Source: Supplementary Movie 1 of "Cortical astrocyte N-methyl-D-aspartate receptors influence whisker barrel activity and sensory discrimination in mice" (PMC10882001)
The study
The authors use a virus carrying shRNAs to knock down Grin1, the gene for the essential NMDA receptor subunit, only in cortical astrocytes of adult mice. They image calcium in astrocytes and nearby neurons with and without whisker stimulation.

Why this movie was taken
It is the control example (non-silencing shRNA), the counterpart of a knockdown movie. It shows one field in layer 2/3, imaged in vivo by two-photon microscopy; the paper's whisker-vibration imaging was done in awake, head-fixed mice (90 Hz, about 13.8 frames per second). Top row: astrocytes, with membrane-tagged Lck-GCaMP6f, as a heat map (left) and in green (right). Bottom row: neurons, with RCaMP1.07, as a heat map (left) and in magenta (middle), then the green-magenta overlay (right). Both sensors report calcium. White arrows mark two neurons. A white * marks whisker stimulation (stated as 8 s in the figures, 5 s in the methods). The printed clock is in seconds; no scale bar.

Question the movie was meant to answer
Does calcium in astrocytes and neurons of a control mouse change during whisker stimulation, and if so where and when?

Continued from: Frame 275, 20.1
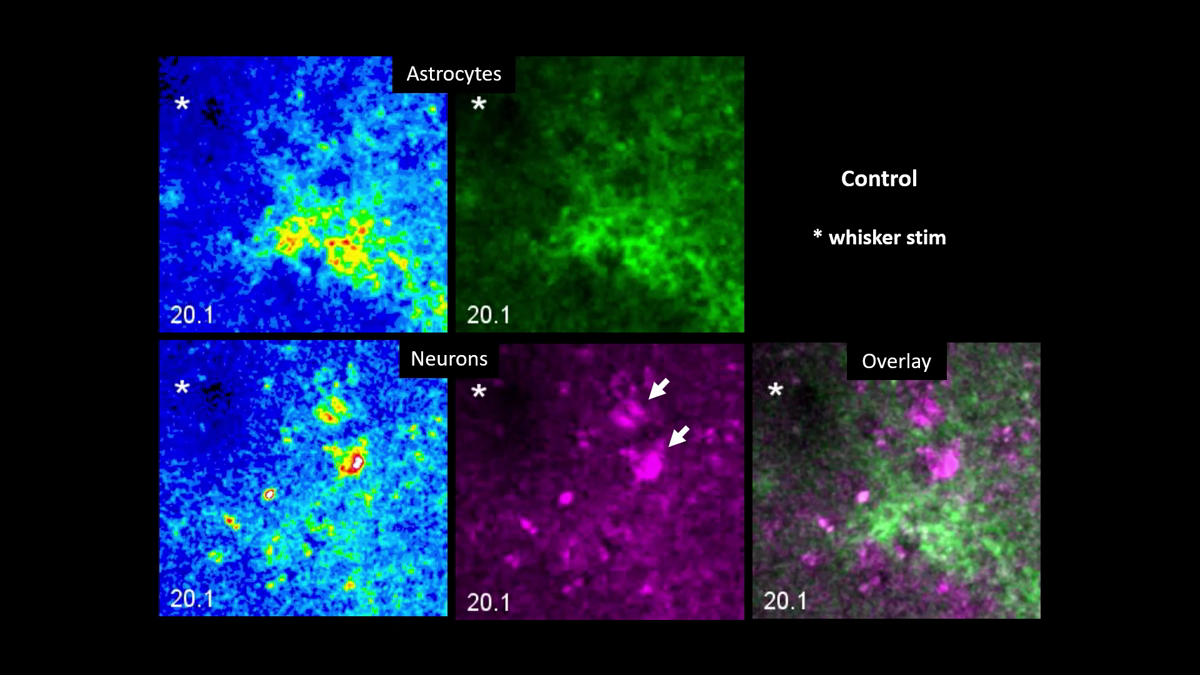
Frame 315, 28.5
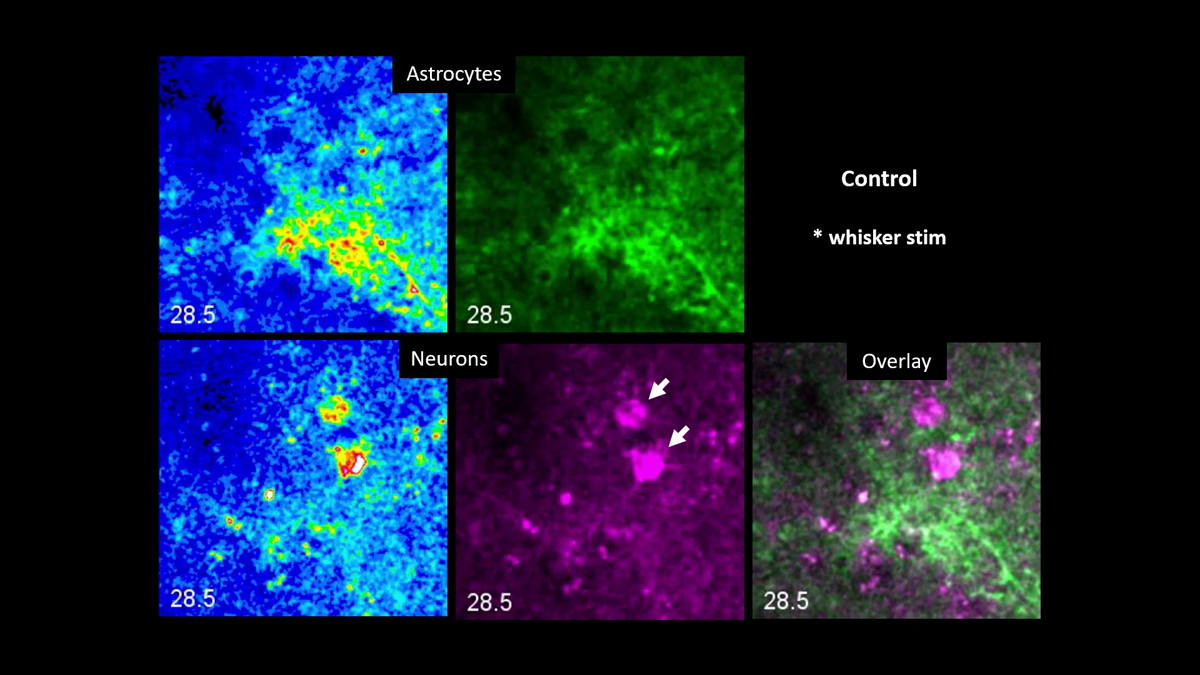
The second stimulus replays, so this is no new trial. Whisker input recruits the wider local network as well as the arrowed neurons, in two phases. Diffuse RCaMP1.07 signal in the neuropil rises by 20.4–21 s, dips near 21.9 s, rises again from 22.8 s and falls by 28.5 s, consistent with calcium entering many fine dendrites and axons. The upper neuron follows both phases and peaks near 25.5 s. The lower soma, already loaded, brightens further as its process appears at 22.8 s; the process lasts to the end of stimulation, so adaptation in it is not consistent between trials. The soma-like structure beside the autofluorescent spot peaks at 21.0 s and is back near rest by 24.3 s, fitting a brief early response.

Astrocyte processes pressed against the lower soma form a cluster of hot points from 24.3 s to about 28 s, beside the neuron carrying the largest load. Released glutamate or potassium from that neuron's synapses could raise calcium there, but the movie doesn't report the messenger. Other spots appear far from it from 25.5 s, above the patch from 26.1 s and on a branch from 27.6 s, all before the mark ends. The diffuse astrocyte signal rises gradually throughout, trailing the neuropil by roughly 2 s.

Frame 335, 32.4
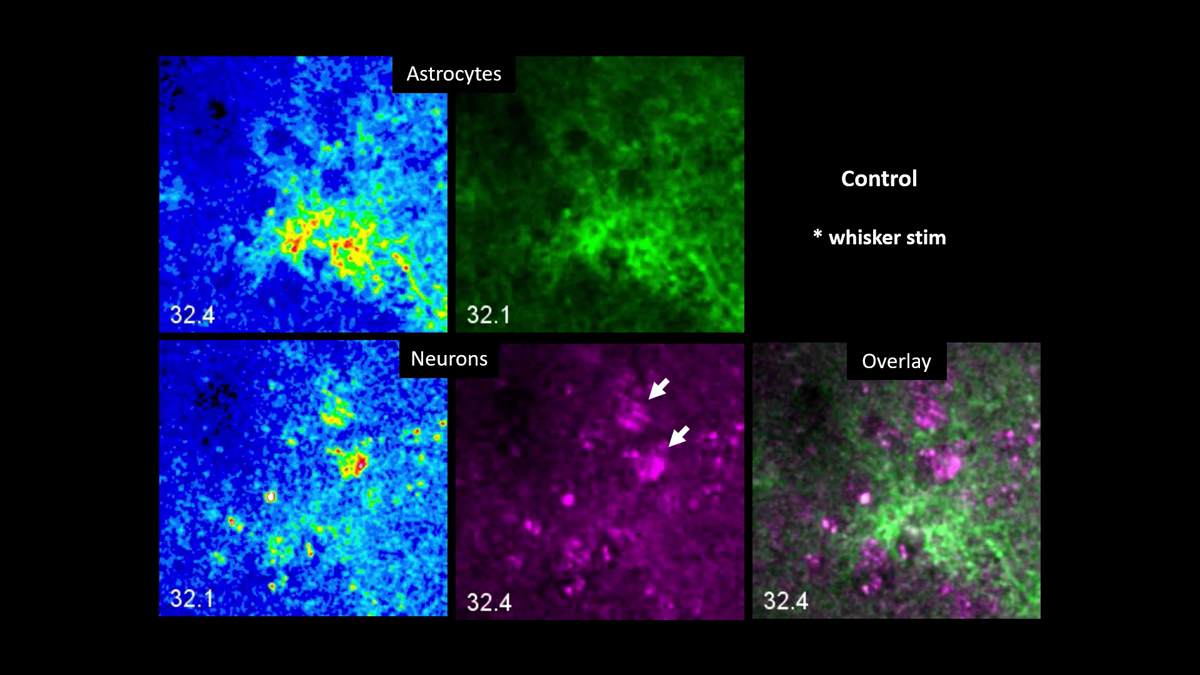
The same post-stimulus interval replays, so this is no new trial. It shows the arrowed neurons losing calcium in two phases. The lower soma drops steeply between 28.5 and 29.4 s, then levels off through 30.6 s before declining slowly to 32.4 s. Pumps and exchangers clear calcium fastest when the load is high, and RCaMP's own unbinding adds a slow tail. The plateau is only a slight rebound, and the tissue moves at 29.1–29.7 s, so the soma returning to focus explains it at least as well as residual firing. The upper neuron settles to a weak ring by about 30 s, and its banding at 32.4 s is motion distortion.

Astrocyte calcium declines more gradually, with the diffuse signal returning to its pre-stimulus level only at about 31.5–32 s, when the neuropil has been low for about 3 s. The spot above the central patch and the far-branch hot spot are lost around 29.1–29.4 s, and neither regains its strength once the tissue steadies, which supports brief microdomain events. Two small spots elsewhere are bright at about 30–31 s and fade by 32 s. At 32.4 s the branch nearer the patch is no brighter than in earlier quiet periods, so it gives no sign of a new local rise.

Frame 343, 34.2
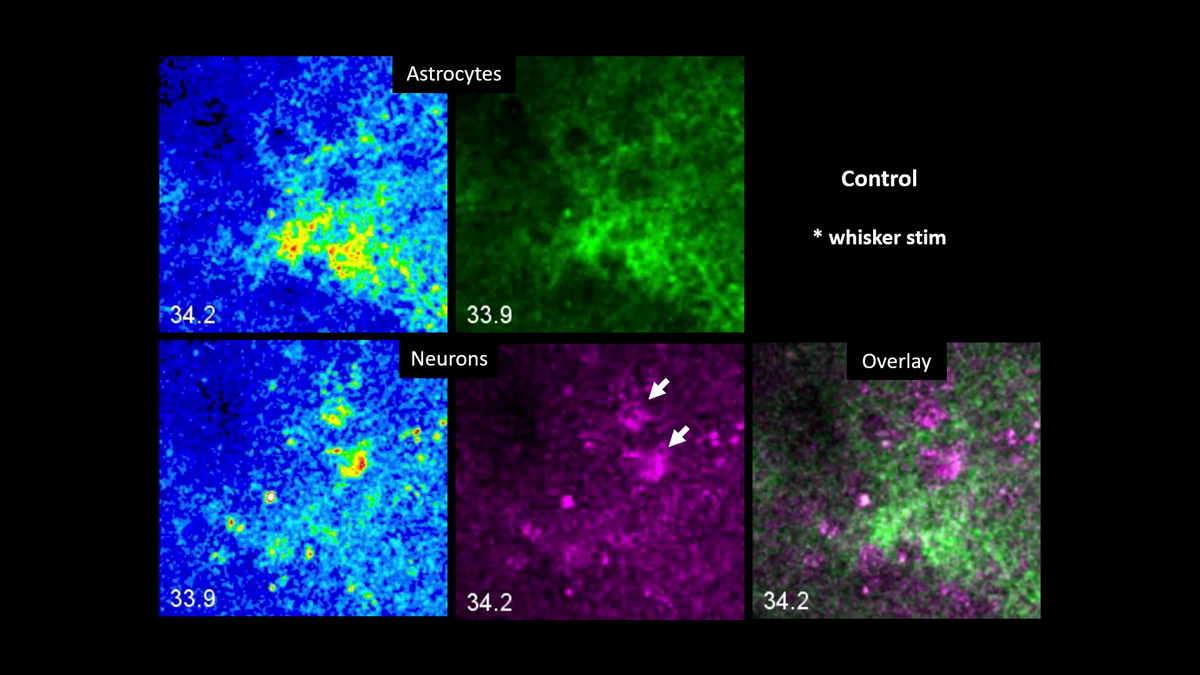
The arrowed neurons hold a low residual calcium load with no new drive, and the astrocytes are quiet. This is the same quiet interval replayed, so it adds no trial. The lower soma remains the brightest neuron and changes only slightly from 32.4 to 34.2 s, consistent with slow RCaMP decay or sparse firing. The upper neuron regains its ring shape as the motion banding clears, so its change in appearance isn't a calcium event.

The diffuse astrocyte signal is back at its pre-stimulus level. The branch running away from the central patch dims by less than a tenth between 32.4 and 34.2 s, and its brightness stays within the range it shows in other quiet stretches, so no calcium event needs to be invoked. Its broken look at 34.2 s comes with a noisier image in the neuronal channel and weaker RCaMP1.07 puncta, pointing to image quality or focus. Resting membrane signal in a dense branch is the simplest reading.

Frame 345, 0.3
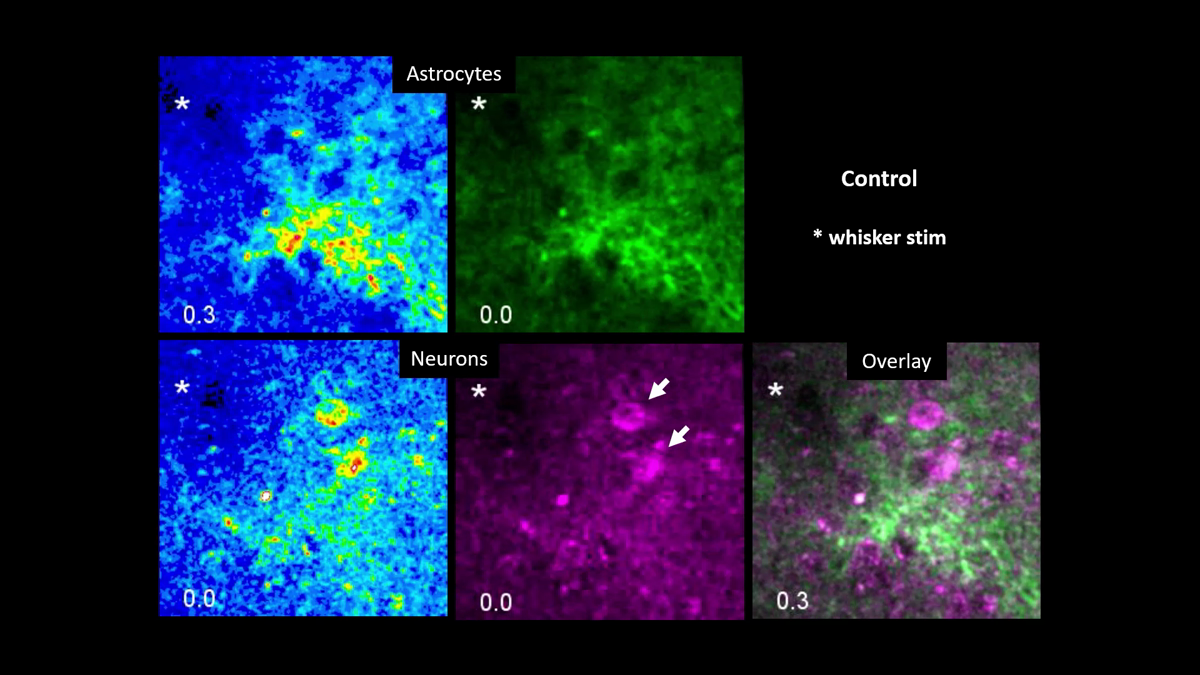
The recording has looped back to its start, so the difference from 34.2 s is a jump between two moments and not a calcium response. Both arrowed neurons already carry a RCaMP1.07 signal by 0.0–0.3 s: the upper soma is a clear ring around its sensor-poor nucleus, and the lower one is compact and bright, with no long process standing out yet. Either spiking began before the first frame or resting calcium and sensor level are already high here. The upper ring is stronger than at 34.2 s, but fine astrocyte branches are also crisper, so better focus probably contributes.

In the astrocytes, one small spot well above the central patch and another at its lower edge are already bright at 0.3 s. I called the spots above the patch at 0.9 s fast transients, but at least one may predate the whisker response, so I would no longer treat it as evoked. With no pre-stimulus baseline, onset can't be judged in this first trial.

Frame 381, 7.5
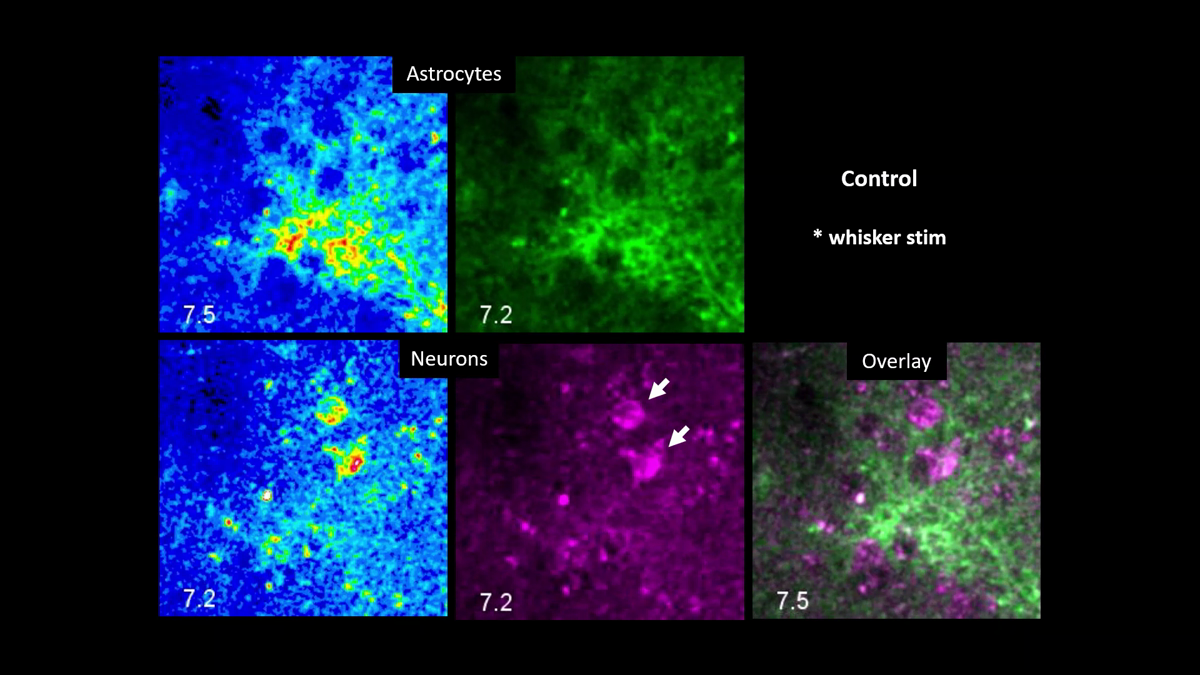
The same first stimulus replays, so it adds no trial, but it shows neurons and neuropil emptying before the astrocytes do. The lower arrowed neuron enlarges and brightens from 0.0 to 0.9 s, so its high signal at the loop start was partly a response still building; I gave too much weight to resting calcium. Its process is sharp at 2.1 and 4.5 s, then gone at 6.0 s with the stimulus mark still on and the soma still full. The plane shifts at 5.1–5.4 s, so this can't be read simply as faster clearance from a thin process. The mark is off by 6.3 s, and by 7.2 s both somata and the surrounding neuropil have dimmed together, fitting reduced network drive.

The astrocyte patch gains a few percent through the stimulus and keeps it at 7.2 s, as does the diffuse signal around it, so astrocyte calcium outlasts the neuronal response. The spot above the patch at 1.2 s is dimmer at 2.4 s and lost by about 3.5 s. A spot at the far edge of the field, from 6.9 s, and a branch away from the patch, rising from 5.1 s while the mark is on, are bright at both 7.2 and 7.5 s, so they aren't single-frame noise. They are probably delayed or spontaneous microdomains.

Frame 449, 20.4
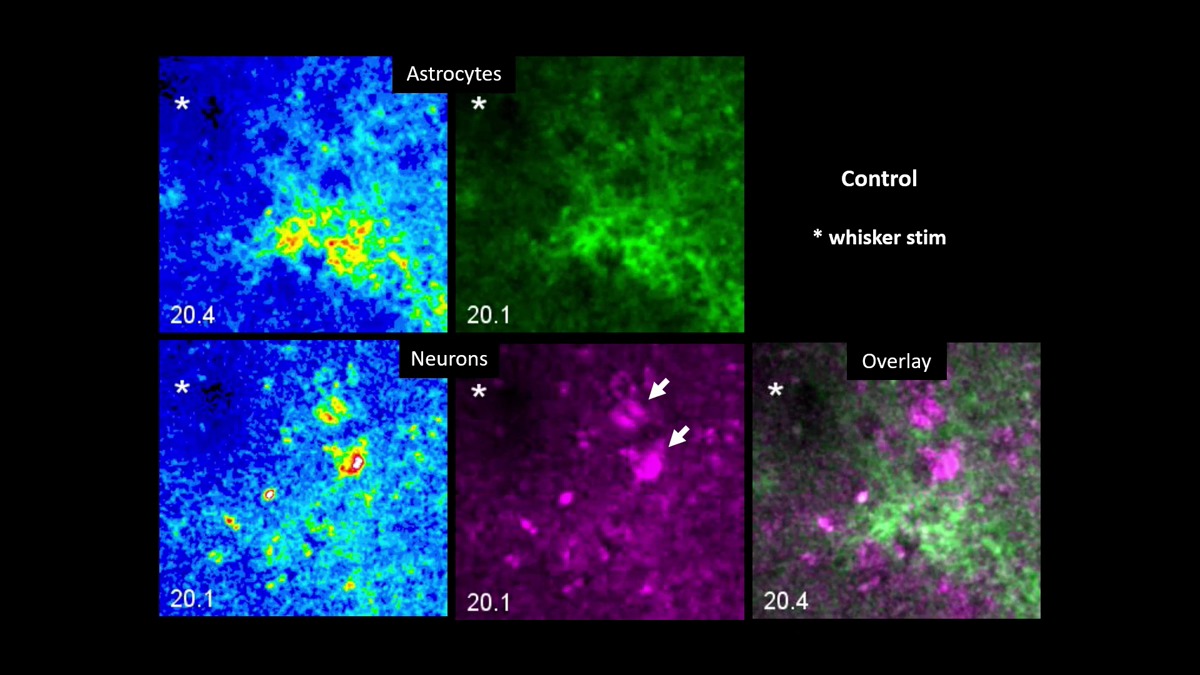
The same interval replays between stimuli, so it adds no trial, but it suggests that the lower arrowed neuron's activity before the second stimulus is fairly selective. Its soma empties to a faint ring by 13.8 s as calcium is cleared. It is loaded at 16.2 and 18.6 s with no stimulus mark, but the jump at 14.7–15.0 s separates these two states, so the loading itself was not recorded. Within the new stretch the upper neuron and neuropil stay near baseline, apart from a brief, small shared brightening at about 17–17.7 s, when the autofluorescent spot is stretched by movement. Firing in this cell or a small ensemble therefore fits better than sustained network activity, although weak shared input could be missed. The mark returns at about 19.0 s, and by 20.4 s upper neuron and neuropil have clearly begun to rise.

In the astrocytes, the spot at the far edge lasts to about 9.6 s and is gone by 11.4 s, fitting a transient lasting seconds. The flare at 16.2 s forms a rounded swelling of signal on one branch, largely faded by 18.6 s, while neighbouring branches stay steady, so calcium probably rises within a single local compartment. At 20.1–20.4 s fine branches and puncta soften, so their fading isn't a calcium response.

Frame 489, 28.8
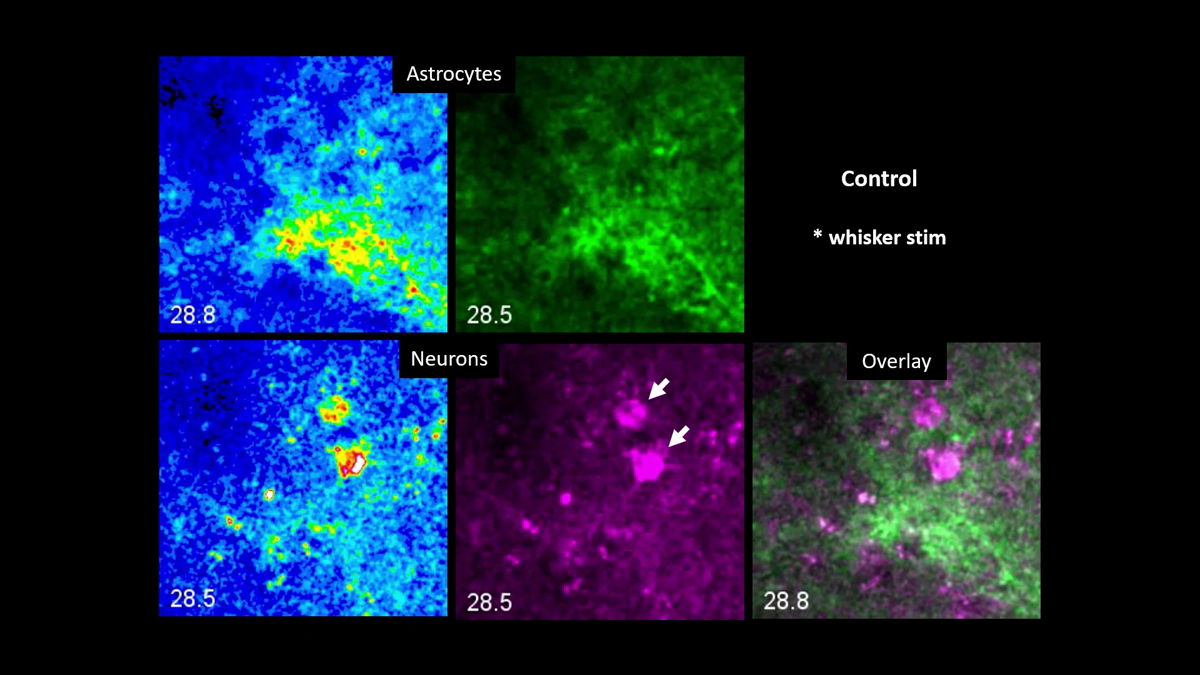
The second stimulus replays, so this is no new trial. Whisker input drives the two arrowed neurons together in two phases. Both brighten with the neuropil by about 21 s, fall back by 22.2 s, then climb again: by 23.4 s the upper ring strengthens and the lower neuron's process emerges. The process remains traceable through the stimulus, interrupted by distortion near 27 s and clear again at 27.9 s, and is lost by 28.5 s. It therefore keeps its calcium while input lasts. The soma-like structure beside the autofluorescent spot is full at 21.0–21.6 s, when that spot is sharp, so it is a real early response and not a product of the distortion at 22.2 s. Another RCaMP1.07 structure near the lower edge is bright at 23.4–24.9 s and then fades, possibly a briefly active cell or dendrite.

In astrocytes, hot points line the flank of the lower arrowed soma from 24.3 to about 28 s, so fine processes touching an active neuron raise calcium locally. The microdomain far from the patch is small at 26.1 s, larger and elongated at 27.3 s, and nearly gone by 28.8 s. Calcium probably spreads along a short process before being cleared. The branch hot spot appears at 27.6 s, shortly before the mark ends, and is strong at 28.5 s.

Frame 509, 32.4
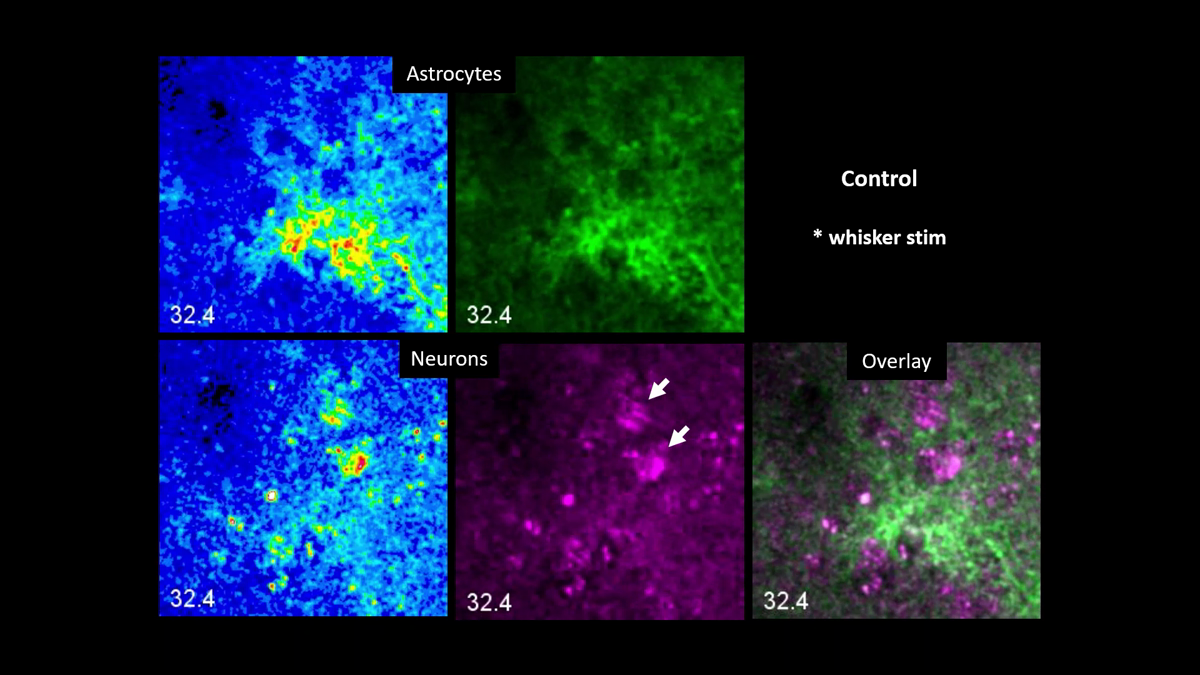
The same post-stimulus interval replays, so it adds no trial, but it shows the network quieting as whisker drive ends, neurons first and astrocytes after. Diffuse RCaMP1.07 signal in the neuropil fades along with both arrowed neurons, as expected if synaptic input and spiking drop together while pumps and exchangers clear calcium. The lower soma changes from a filled, saturated body at 28.5 s to one with a darker interior by 31.2–32.4 s, probably its sensor-poor nucleus showing again as the cytoplasm empties. Inactive fine puncta blur at 29.4 s and sharpen by 30.6 s with the soma, so its slight rebound then is better explained by focus than by firing.

In astrocytes, the diffuse signal remains raised at 29.4 s and drifts down to about 32 s, the patch dimming by a few percent with it. In other somatosensory cortex work astrocyte calcium also lags neuronal activity by seconds [PMC7378834]. A small spot at the end of a branch on the patch's far side, away from the 28.5 s hot spot, is bright at 30.0–31.2 s and weaker by 31.8 s, and another beyond the upper neuron has nearly the same timing. These may be further local microdomains, but their onsets fall within or just after the movement.

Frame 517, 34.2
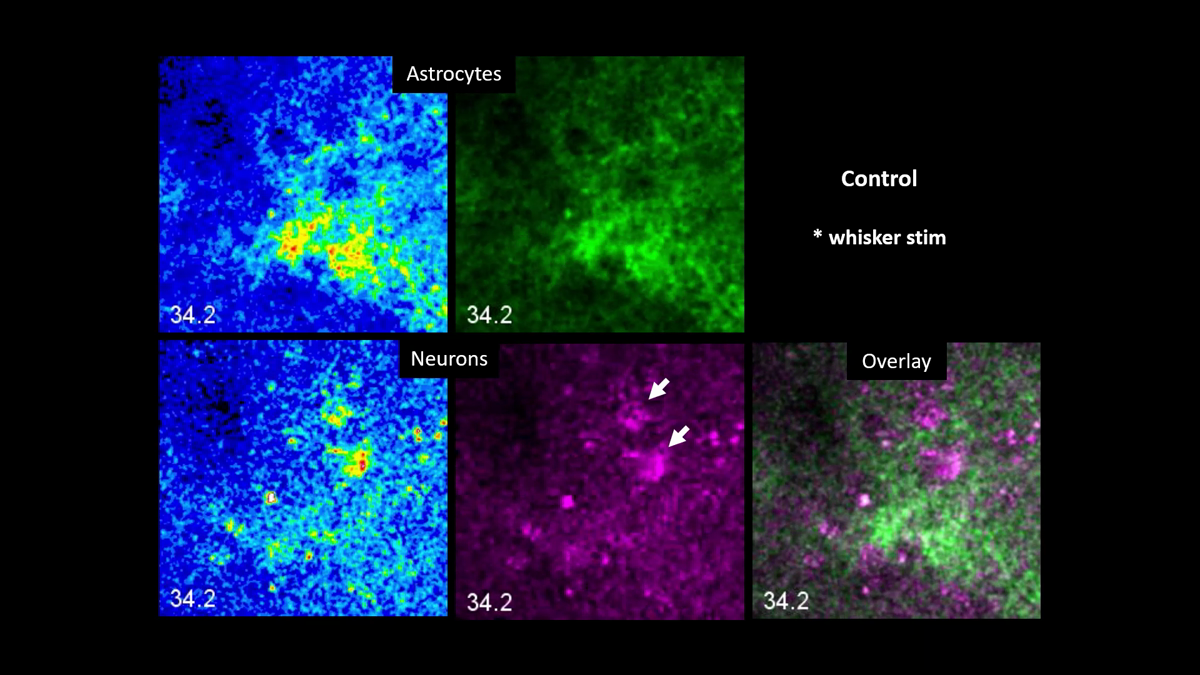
The neurons and astrocytes stay near rest, about 5 s after whisker drive ended; this is the same interval replayed, so it adds no trial. The lower arrowed neuron keeps a small calcium load: its signal sits in a crescent on one side of the soma, with a short stub opposite, and both change little from 32.4 to 34.2 s. The crescent is probably cytoplasm around a sensor-poor nucleus, and the stub may be a proximal dendrite or a neighbouring process. The upper neuron stays a weak ring, and the neuropil shows no clear new rise, so there is no sign of renewed network input.

In the astrocytes, the diffuse signal has returned to its pre-stimulus level. The branch beyond the central patch dims slightly from 32.4 to 34.2 s, by less than a tenth and within its usual resting range, so it does not show a calcium event ending. Its fragmentation at 34.2 s comes with extra grain in the neuronal channel and weaker neuronal puncta, so I would not read that last step as calcium clearance either.

